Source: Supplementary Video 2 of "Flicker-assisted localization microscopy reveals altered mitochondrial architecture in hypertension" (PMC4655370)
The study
The authors develop an image-analysis method that uses changes in mitochondrial membrane potential over time to outline individual, electrically separate mitochondria in live, freshly isolated cells and tissue. They apply it to artery smooth muscle from rats with normal or high blood pressure.

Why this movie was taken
It shows the raw signal and the processed signal on which the method relies. A live, freshly isolated smooth muscle cell (rat artery; strain not stated for this cell) is loaded with TMRE (62.5 nM), a dye that gathers in mitochondria according to their membrane potential. It is imaged by widefield epifluorescence; the excitation light is also the mild stimulus used to act on the mitochondrial permeability transition pore. Upper panels: TMRE fluorescence (grey). Lower panels: the same images overlaid with the computed rate of change of fluorescence, red for depolarisation and blue for repolarisation. Left: whole-cell view; right: close-up. The printed clock (min:s) runs from 00:00 to 12:27. Scale bar lengths are not known.

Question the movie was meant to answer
How does TMRE fluorescence behave over time in different parts of the cell, and what does the rate-of-change overlay show about where and when it changes?

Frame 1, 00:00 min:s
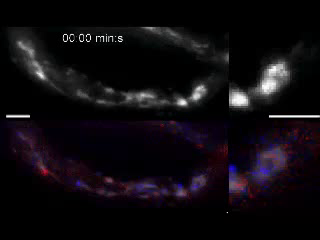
This freshly isolated arterial smooth muscle cell holds a population of mitochondria whose respiratory chains pump protons out of the matrix, leaving the inside strongly negative. That potential drives ATP synthesis and calcium uptake, and it draws in the cationic dye TMRE. At this low dye concentration, a mitochondrion that depolarises should dim as TMRE leaks into the cytosol, and one that repolarises should brighten again. The experiment exploits a known vulnerability: illuminated TMRE generates reactive oxygen species, which can help open the permeability transition pore in the inner membrane and collapse the potential. Regions that change together probably share one continuous inner membrane, so timing can separate organelles that widefield blur merges.

At the start, the mitochondria are energised, with TMRE concentrated in strands and clumps along the curved, elongated cell over a dim cytosol. The close-up shows a compact body with two strongly loaded lobes beside another bright body; whether the lobes are one electrical unit cannot be told from shape. The rate overlay shows only small, mixed patches, the strongest being a local depolarisation signal on a strand toward one end of the cell. There is no coordinated loss of potential yet, and much of the fine speckle is probably noise.

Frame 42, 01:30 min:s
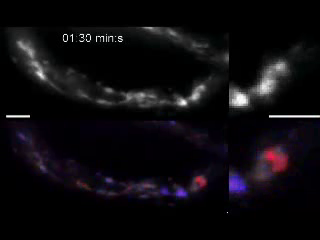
Mitochondria in this cell are beginning to lose potential singly and briefly, while the rest of the population stays energised and keeps its TMRE. In the two-lobed body, only the tip of the lobe farther from its bright neighbour depolarises at about 00:31, losing roughly two thirds of its TMRE signal, and it repolarises by 00:45 to 00:58. By 01:30 a different part of the same lobe is depolarising: the outer flank and inner side dim, so the lobe looks narrower, while the tip and the other lobe keep their dye. This mismatch suggests that the body contains several electrically separate mitochondria packed together, and that even the far lobe is not one of them.

Recovery within seconds means the inner membrane can reseal and proton pumping can rebuild the potential, which fits brief permeability transition pore openings, though the movie does not identify the pore. Mid-cell, a small mitochondrion under the central cluster dims from about 01:03 and is restored by 01:21, so the same behaviour is not confined to the two-lobed body. The neighbouring body gains a little TMRE around 01:21 to 01:30, either by hyperpolarising or perhaps by taking up dye released nearby.

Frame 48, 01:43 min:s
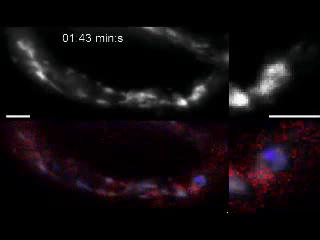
The outer flank and inner side of the far lobe rebuild their membrane potential, ending the loss seen at 01:30. The rate signal is near zero at 01:34, when the flank has lost about half of its TMRE, and turns to strong repolarisation by 01:39 to 01:43, when the lobe broadens again. Recovery fills nearly the same outline as the loss, while the tip, which had its own dip earlier, and the near lobe hold steady. Flank and inner side may therefore share one inner membrane or have been triggered together; either way the membrane can reseal and the respiratory chain still pumps. A reversible pore opening is the likely cause, though not proven.

Other mitochondria flicker on their own schedules: a thin strand midway along the cell depolarises from about 01:34 and is still dim at 01:43, while part of the nearby cluster, which had lost potential around 01:21, recovers by 01:39. The faint, diffuse loss signal at 01:43 extends beyond the mitochondria, so it probably reflects background dimming or noise, although dye leaving the cytosol for the recovering lobe could contribute locally.

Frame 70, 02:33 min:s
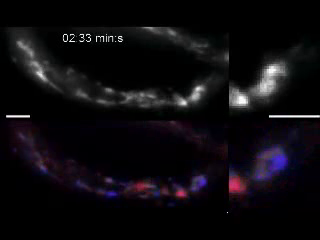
The mitochondria keep cycling locally between loss and recovery of potential, and the population stays energised. In the far lobe of the two-lobed body, loss visits one region after another: the tip at 01:52, the outer flank by 01:57 and the inner side at 02:01, all largely restored by 02:10 to 02:15. The flank weakly loses TMRE again at 02:19, and at 02:24 the base of the near lobe depolarises while the far lobe changes little, supporting separate electrical units. By 02:33 the flank repolarises.

Each patch covers only part of the far lobe, so it probably holds several mitochondria. The order from tip to flank to inner side could mean that one opening helps trigger the next, but a single sequence could also be chance.

The neighbouring body alternates between gain and loss, dips visibly at 01:57, then shows strong depolarisation at 02:33, with its TMRE dimming on one side. A mid-cell cluster also depolarises while a nearby strand repolarises. Such opposite, simultaneous changes argue against bleaching or a cell-wide collapse. Brief pore openings triggered locally by light-generated reactive oxygen species would fit, but calcium or respiratory fluctuations remain possible.

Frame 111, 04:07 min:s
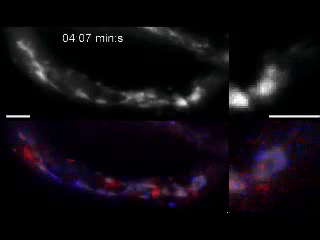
Single mitochondria keep losing and rebuilding potential, but some now end the interval with less TMRE. In the two-lobed body, the base of the near lobe depolarises first, at 02:42 to 02:46, and is clearly dim by 02:51, when the loss extends as a band along the outer flank. At 03:00 to 03:04 the base repolarises strongly while the flank is still low, and by 03:22 the flank recovers while the junction between the lobes depolarises. Base and flank may have shared a trigger, but their different recoveries favour separate units whose borders do not follow the visible lobes.

The inner side also loses potential at 03:13, and the far tip depolarises from 03:49. At 04:07 the far lobe remains dim and narrow despite a weak recovery signal, so its potential has not been restored. The neighbouring body, dimmed since 02:33, instead climbs back from 03:22 to 03:59, so its TMRE gain is mainly recovery from its own loss.

Mid-cell, a strand depolarises at 03:38 and recovers by 03:49, whereas a small mitochondrion shows repeated loss and has nearly disappeared by 04:07. Near the cell's bend, a bright strand dims from about 03:04 and is restored by 03:54. Longer or repeated pore openings could explain such dips.

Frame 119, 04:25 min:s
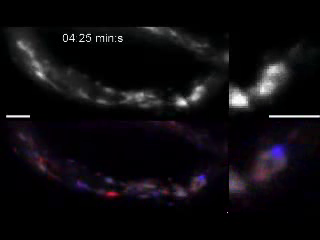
Mitochondria that had lost potential are re-energising, so those losses were reversible. In the two-lobed body, weak, diffuse repolarisation at 04:12 fades by 04:18. Recovery then concentrates at the far tip at 04:21 while the outer flank beside it depolarises, and by 04:25 the tip's gain is strong and compact and the far lobe is broad and TMRE-rich again. Tip and flank moving in opposite directions supports separate electrical units within that lobe, although a small shift could contribute.

The small mid-cell mitochondrion that had nearly vanished at 04:07 repolarises from 04:12 to 04:21 and is visible again, so it had not permanently failed; resealing or a return to focus could explain this. A strand on the cell's lower edge gains potential at 04:12 but depolarises by 04:25.

Between the mid-cell cluster and the neighbouring body, strong depolarisation at 04:18 to 04:21 leaves a TMRE-poor gap. Loss was seen slightly nearer the cluster at 04:07, so it may have passed between neighbours, perhaps through local reactive oxygen species, or the two may be independent.

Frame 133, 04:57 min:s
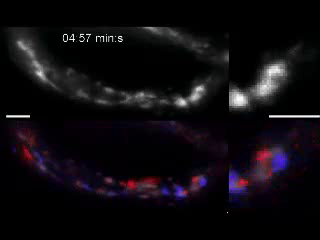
Mitochondria inside the two-lobed body keep flickering, and the far lobe's outer flank now behaves like a small electrical unit of its own. It depolarises with the tip at 04:30, then repolarises as a compact patch at 04:43, depolarises at 04:52 and repolarises at 04:57 in nearly the same outline. No matching opposite signal accompanies the 04:43 gain or 04:52 loss, so movement is an unlikely explanation for those changes. The inner side depolarises separately at 04:39 and again at 04:57, although the pairing at 04:57 could include a slight shift. Both lobes stay TMRE-rich, so these are brief, partial losses, consistent with pore flickering.

The neighbouring body loses potential from 04:34 and is dimmer by 04:52, then mostly repolarises at 04:57. The TMRE-poor gap beside the mid-cell cluster repolarises from 04:52 and dye reappears there, showing that its loss was reversible. Meanwhile, the cluster's upper edge depolarises along a band, possibly several mitochondria triggered together, but one frame cannot establish spread.

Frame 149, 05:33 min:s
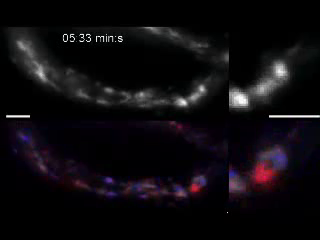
Three parts of the two-lobed body, its outer flank, inner side and near lobe, lose potential at different times, which supports several electrically separate mitochondria packed within it. The outer flank depolarises strongly at 05:01, reversing its gain at 04:57. The near lobe and adjoining inner side lose TMRE at 05:15; by 05:19 the near lobe is repolarising while the inner side of the far lobe still depolarises. That inner loss deepens at 05:24 as the flank repolarises. By 05:33 the far lobe has shrunk to a compact, energised spot on its outer side, and the near lobe is depolarising again and dimmer. Repeated or longer pore openings, perhaps promoted by light-generated reactive oxygen species, could explain this incomplete recovery.

The neighbouring body dips at 05:10 but is TMRE-rich again within seconds, arguing against general bleaching. The gap beside the mid-cell cluster depolarises again at about 05:08 and recovers just as fast. The cluster responds unevenly: patches of it repolarise at 05:08 and 05:24, but its end farthest from the neighbouring body, where the band of loss at 04:57 was strongest, holds only about half its earlier TMRE through 05:33. Here the loss has outlasted a flicker, so the pore may have stayed open or the respiratory chain may not yet have rebuilt the potential.

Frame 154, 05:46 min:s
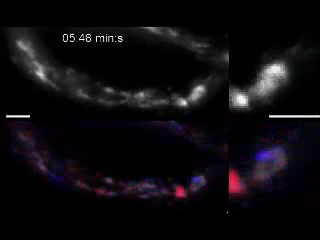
The two-lobed body re-energises, so the incomplete recovery at 05:33 was temporary. At 05:37 the near lobe and inner side repolarise together while the outer flank depolarises; a slight shift could add to that pairing. By 05:42 the inner side still gains TMRE, but the near lobe's base weakly loses it and the far tip depolarises. By 05:46 recovery runs along the inner edge toward the tip, and the far lobe is broad again. The inner side and near lobe recover together but then diverge, suggesting closely timed neighbours rather than one continuous inner membrane.

The neighbouring body then depolarises abruptly on its side facing the mid-cell cluster, leaving a smaller energised core. That sharp boundary suggests it also contains more than one electrical unit. Elsewhere, a strand near the cell's bend depolarises at 05:37 and repolarises by 05:46, while a lower-edge strand left of mid-cell loses TMRE. These staggered, reversible losses still fit local pore flickering; the diffuse loss at 05:42 is probably background noise.

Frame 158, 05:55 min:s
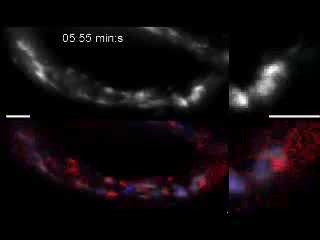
The outer flank of the two-lobed body loses potential while its neighbours recover, again marking it as a separate electrical unit. At 05:51 depolarisation covers the flank and spreads weakly across the near lobe, while the inner edge still repolarises faintly. By 05:55 the near lobe and far tip have turned to weak recovery, but the flank is still losing TMRE and a notch has appeared in the body's outer side. The flank and near lobe thus start losing potential together and then separate, as expected if neighbouring mitochondria share a trigger but not an inner membrane.

The neighbouring body's side facing the mid-cell cluster shows a repolarisation signal by 05:51, so its abrupt loss at 05:46 has stopped, but the gain is small and the body stays dimmer than before. A partial recovery like this would fit one mitochondrion of a packed group resealing, or one resealing incompletely. Just then the gap beside the cluster depolarises strongly, fading by 05:55. Local reactive oxygen species could link these two losses, but coincidence is equally possible. The lower-edge strand left of mid-cell gains, then loses potential. The speckled loss beyond the body at 05:55 lies where there is little TMRE and is probably noise.

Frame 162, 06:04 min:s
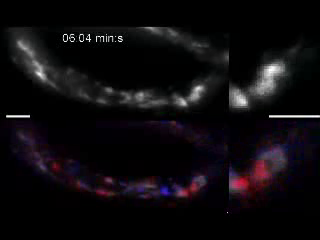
Loss of potential now appears in two neighbouring mitochondrial bodies in succession, while the far lobe of the two-lobed body stays energised. The neighbouring body, which had only partly recovered by 05:55, starts to lose TMRE again by 06:00. By 06:04 its loss is strong on the side facing the two-lobed body, a second step down after 05:46, and the near lobe, weakly recovering until then, also depolarises sharply and dims. This order would fit a trigger passing between adjacent organelles, perhaps reactive oxygen species, but independent pore openings are equally possible.

The far tip depolarises only briefly at 06:00, after the flank's strongest loss has ended, and by 06:04 the far lobe is almost steady. The near lobe's separate loss again argues against one continuous inner membrane.

The gap beside the mid-cell cluster strongly repolarises at 06:04, so its loss was again reversible. The speckle beyond the two-lobed body turns to weak gain by 06:00, supporting noise.

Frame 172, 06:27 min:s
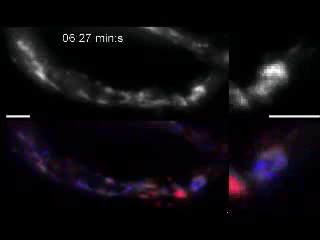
The two mitochondrial bodies that lost potential together at 06:04 now move in opposite directions, so any trigger passing between them does not reliably couple them. The neighbouring body's loss eases by 06:13 and is nearly steady at 06:18 to 06:22. By 06:27 it depolarises strongly across most of its visible area and has clearly dimmed, while the two-lobed body repolarises, most strongly at the near lobe and inner side. Some of that gain could be uptake of TMRE released next door.

Within the two-lobed body, the far tip and the junction between lobes depolarise at 06:09. The outer flank then gains potential at 06:13, loses it at 06:18 and recovers at 06:22, in a similar outline each time, again behaving as one small unit. The inner side gains as the flank loses at 06:18, though a slight shift could contribute.

Mid-cell, part of the cluster loses potential at 06:09 to 06:13, and weaker losses are scattered across it at 06:27, while a lower-edge strand repolarises from 06:22. Flickering therefore remains local.

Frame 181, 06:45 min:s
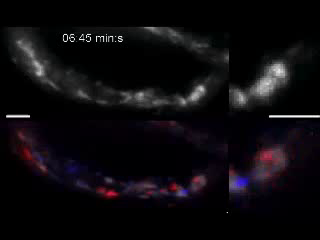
The two-lobed body's mitochondria diverge again: the near lobe completes its recovery while the inner side of the far lobe loses potential. At 06:31 the near lobe gains TMRE strongly as depolarisation starts along the far lobe's inner edge. By 06:38 the gain is fading but the inner loss persists; after a near-steady moment at 06:40, loss returns as a compact patch at 06:45. The near lobe is now broad and TMRE-rich, while the far lobe has narrowed to an energised spot on its outer side, much as at 05:33. That repeat supports a separate inner-side mitochondrion.

The neighbouring body's strong loss ends by 06:31, after stepwise dimming since 05:46. A repolarisation signal appears from 06:40 and is strong by 06:45, so it resealed and resumed pumping within about 20 seconds of its deepest loss, although little TMRE has returned yet.

A small mid-cell mitochondrion starts to depolarise around 06:30 and has lost more than half of its TMRE by 06:38. The lower-edge strand beside it then depolarises. The bright strand near the cell's bend loses about half its TMRE between 06:38 and 06:45, and a second strand toward that end dims less. These drops are abrupt while other parts of the cell hold steady, so they are probably local losses of potential rather than bleaching or movement.

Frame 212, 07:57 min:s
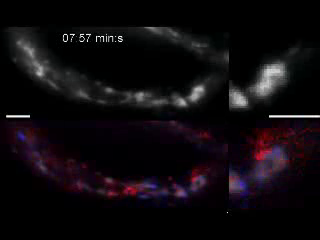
The mitochondria keep their population energised through further local losses, and the two clearest losses at 06:45 are undone, though not all. The small mid-cell mitochondrion repolarises at 06:58, dips again around 07:17 to 07:21, recovers, and is losing potential once more at 07:57. The lower-edge strand beside it regains only a little TMRE by 07:07 and stays dim for most of the interval. The strand near the cell's bend recovers by about 07:17 but is losing again from 07:35.

In the two-lobed body, the near lobe and inner side repolarise together by 07:07. The near lobe depolarises from 07:17, strongly at 07:21, and recovers by 07:34, while the far tip weakly loses TMRE around 07:30; this again fits separate electrical units. At 07:48 a broader loss signal covers the near lobe and inner side, but little TMRE is lost. By 07:57 the inner edge is losing potential, and the speckle beyond it is probably noise or out-of-focus dye.

The neighbouring body depolarises at 06:58, repolarises by about 07:30, then depolarises at 07:43. It nevertheless ends brighter than at 06:45, arguing against cumulative failure or simple bleaching. The gap beside the cluster loses potential around 07:17 and regains it by 07:48. Part of the cluster depolarises at 07:57 beside a repolarising strand, consistent with reversible pore flickering, though calcium or respiratory fluctuations remain possible.

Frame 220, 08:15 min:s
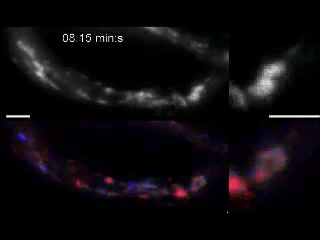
The neighbouring body undergoes another large loss of potential, and this time the loss appears to build across it. At 08:01 most of the body is still gaining TMRE, but a small patch facing the two-lobed body depolarises. Loss involves more of the body by 08:06 and most of it by 08:10, leaving it markedly dim at 08:15 with a faint rim on that side. Sequential pore opening in packed mitochondria could produce this, perhaps through reactive oxygen species, as could unequal timing within one organelle.

In the two-lobed body, the outer flank and near lobe depolarise together at 08:01. The near lobe then repolarises from 08:06 to 08:10 while the flank keeps losing potential, again suggesting a shared trigger but separate membranes. The near lobe ends TMRE-rich despite weak renewed loss at its base.

Mid-cell, the cluster repolarises after its 07:57 loss. Its end farthest from the neighbouring body, dim since the band of loss at 04:57, now regains much of its TMRE, so even a depolarisation lasting about three minutes was not permanent there. The small mitochondrion depolarises by 08:06, recovers briefly at 08:10 and depolarises again at 08:15.

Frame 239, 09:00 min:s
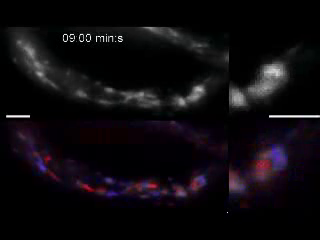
The neighbouring body rebuilds its membrane potential in two steps, so its large loss at 08:15 was reversible too. It is nearly steady at 08:19, repolarises strongly at 08:28, pauses around 08:37 and gains again at 08:46, ending compact and TMRE-rich. Stepwise recovery could mean that several packed mitochondria reseal at different times, or that one reseals incompletely at first.

As its recovery begins, the near lobe's inner side and the far tip depolarise at 08:28. The outer flank then repolarises as a compact patch at 08:37 and loses potential with the tip at 08:46, while the near lobe's base gains weakly. By 09:00 the far lobe's outer side is recovering while the junction between lobes depolarises, leaving the far lobe bright and the near lobe dimmer. This again fits separate membranes, though a slight shift could exaggerate the final pairing.

The cluster's end facing the neighbouring body depolarises at 08:51, and the TMRE-poor gap is clear again by 09:00. The small mid-cell mitochondrion repolarises from 08:51, and flickering remains local.

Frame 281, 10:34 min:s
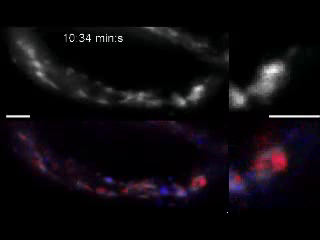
The mitochondria of the two-lobed body again lose and regain potential in turn, and some dips now last half a minute. The far tip depolarises at 09:13 while the outer flank holds steady, and it stays dim until it repolarises around 09:45. The near lobe loses TMRE at 09:31 and its base still is at 09:45, when the lobe is clearly dim. The base regains potential at 09:49 and the inner part of the lobe by 09:54, but the base depolarises again at 09:58 and recovers only partly, with the inner side, by 10:18. At 10:34 the outer flank depolarises as a compact patch, with weaker loss on the inner side and junction, and the far lobe narrows on its outer side. No comparable gain appears opposite, so movement is unlikely to explain the flank's loss, which again marks it as a separate electrical unit.

The neighbouring body dims by 09:31 and recovers to a compact, TMRE-rich core by 10:03. The gap beside the mid-cell cluster, TMRE-poor since 08:51, repolarises at 10:34 after about 100 seconds. The small mid-cell mitochondrion, lost between 09:45 and 09:58, also repolarises around then. After more than ten minutes of illumination, even long local losses can still be reversed, which fits transient pore opening but does not prove it.

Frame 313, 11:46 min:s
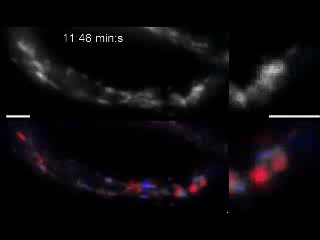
The outer flank and near lobe of the two-lobed body lose potential close together but recover on very different schedules, which is strong evidence for separate membranes. The flank depolarises at 10:34. At 10:39 the near lobe depolarises strongly while the flank briefly repolarises, and at 10:43 both are losing TMRE. The junction side of the near lobe repolarises by 10:57, as the far tip depolarises, but the lobe's base regains only part of its dye and is still dim at 11:46. The flank instead flickers: it is restored by 10:57, loses potential at 11:06 and recovers as a compact patch at 11:10. It weakly depolarises again from about 11:28 while the near lobe gains at 11:37, and by 11:46 both are losing TMRE as two distinct patches.

The flank leads both times, so its reactive oxygen species might help open pores next door, but at 02:46 the near lobe's base lost potential first, so coincidence is at least as likely.

The neighbouring body alternates between loss and gain, loses potential strongly at 11:37 and is dimmer by 11:46. The gap beside the cluster depolarises by 11:24 and is TMRE-poor again afterward. The small mid-cell mitochondrion drops out and returns within seconds around 11:15. Within the cluster, adjacent patches move oppositely at 11:46, so flickering remains local.

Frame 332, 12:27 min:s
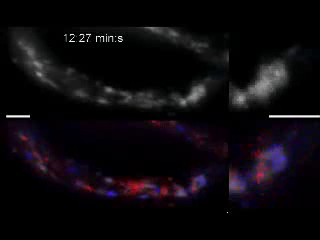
The near lobe and outer flank of the two-lobed body, which lost potential together at 11:46, again recover separately. The near lobe starts regaining TMRE by 11:55 and its base repolarises strongly at 12:06 to 12:09, filling again after about a minute and a half of dimness; the flank's recovery begins at 12:13 and is strongest as a compact patch at 12:18. The inner side follows its own cycle, with loss at 11:55, weak gain at 12:00 and compact loss at 12:09. This repeat strengthens the case for separate membranes. Repolarisation spreads across most of the body by 12:22, leaving both lobes broad at 12:27, with TMRE restored in base and flank despite weak loss along the inner side and near lobe.

Adjacent patches of the mid-cell cluster swap direction by 12:00, then both depolarise at 12:22, and the cluster ends dimmer. The gap beside it repolarises at 12:00 but depolarises again at 12:18. Two strands toward the cell's far end lose about 40% of their TMRE in abrupt steps, one by about 12:00 and one by 12:18, which points to local loss of potential more than to bleaching. The neighbouring body regains only a little after its 11:37 loss. After twelve minutes, losses remain local with no cell-wide collapse, and resealing still works in the two-lobed body; the latest cluster loss has no visible recovery yet.

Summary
Mitochondria in this arterial smooth muscle cell hold TMRE because respiratory proton pumping keeps their matrix negative; potential loss releases dye and re-energising draws it back. Throughout the movie, small mitochondrial regions lose and rebuild potential on their own schedules, without cell-wide collapse. The tip of the two-lobed body's far lobe dips and recovers within seconds at about 00:31; by 01:30 the loss is in its flank and inner side instead. From then on, outer flank, inner side, far tip and near lobe repeatedly change separately, suggesting several packed electrical units. Losses range from seconds to minutes: a small mid-cell mitochondrion nearly disappears by 04:07 and is back by 04:25, the gap beside the cluster stays TMRE-poor from 08:51 to 10:34, and one end of the cluster is dim from 04:57 until about 08:15. The neighbouring body dims from 02:33 and recovers, steps down from 05:46 to 06:27 and recovers, collapses again by 08:15, refills in two steps by 09:00, and ends dim. At 12:27 the two-lobed body is broad but dimmer than at 00:00. Flickers of this kind in such cells are attributed to transient pore opening (PMC4967731), but this movie does not identify the pore.

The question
The movie answers the question clearly for where and when TMRE changes, and partly for what those changes mean. TMRE fluctuates asynchronously and mostly reversibly. The overlay resolves compact patches, often smaller than the visible bodies: tip gain beside little change or weak loss at 04:25, flank loss beside weak recovery at 05:55, strong neighbouring-body loss at 08:15, and mainly outer-side gain against inner-side loss at 12:27. At 00:00 it shows only weak, mixed signals. Because it reports rate, a mitochondrion that stays depolarised shows no signal, so the TMRE images are needed to see lasting losses. Speckle where TMRE is scarce, as beyond the two-lobed body at 05:55, is probably noise. The cell barely moves between images, so movement does not explain the patches. They suggest electrical borders but cannot prove them, because widefield blur and shared triggers can mimic separation or unity.

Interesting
First, the rate signals support electrical borders inside the two-lobed body. Neighbouring points within the flank or within the near lobe's base change together (correlation about 0.9), whereas flank and base are uncorrelated (about -0.1), flank and tip weakly related (0.36), and the two parts of the near lobe partly related (0.48). The flank seems to lead the near lobe at 10:34 and before 11:46, but not at 02:46, and no consistent lead or lag appears over the whole movie, so a trigger passing between them is not supported. Confidence in separation is fairly high for flank and base, low within the near lobe. Test by illuminating only the flank and watching its neighbours.

Second, the neighbouring body's loss builds from 08:01 to 08:15 and recovery pauses around 08:37. Several packed mitochondria, or one resealing incompletely, could explain this. The stepwise recovery is moderately certain; its cause is not. Super-resolution or electron microscopy with a photoactivatable matrix protein could distinguish them. Cyclosporin A, which makes such flickers rarer in myotubes (PMC4244163), could test pore involvement.

Third, total TMRE signal along the main cell falls by roughly 15%, mostly after about 06:30, and several mitochondria are dimmer at 12:27. In illuminated myotubes a slow, general fall was put down to bleaching (PMC4244163). Here some strands drop in abrupt steps, which points to local loss of potential as well. The dimming is fairly certain, its cause uncertain. Test with a potential-insensitive mitochondrial marker, varied light doses, and FCCP calibration.

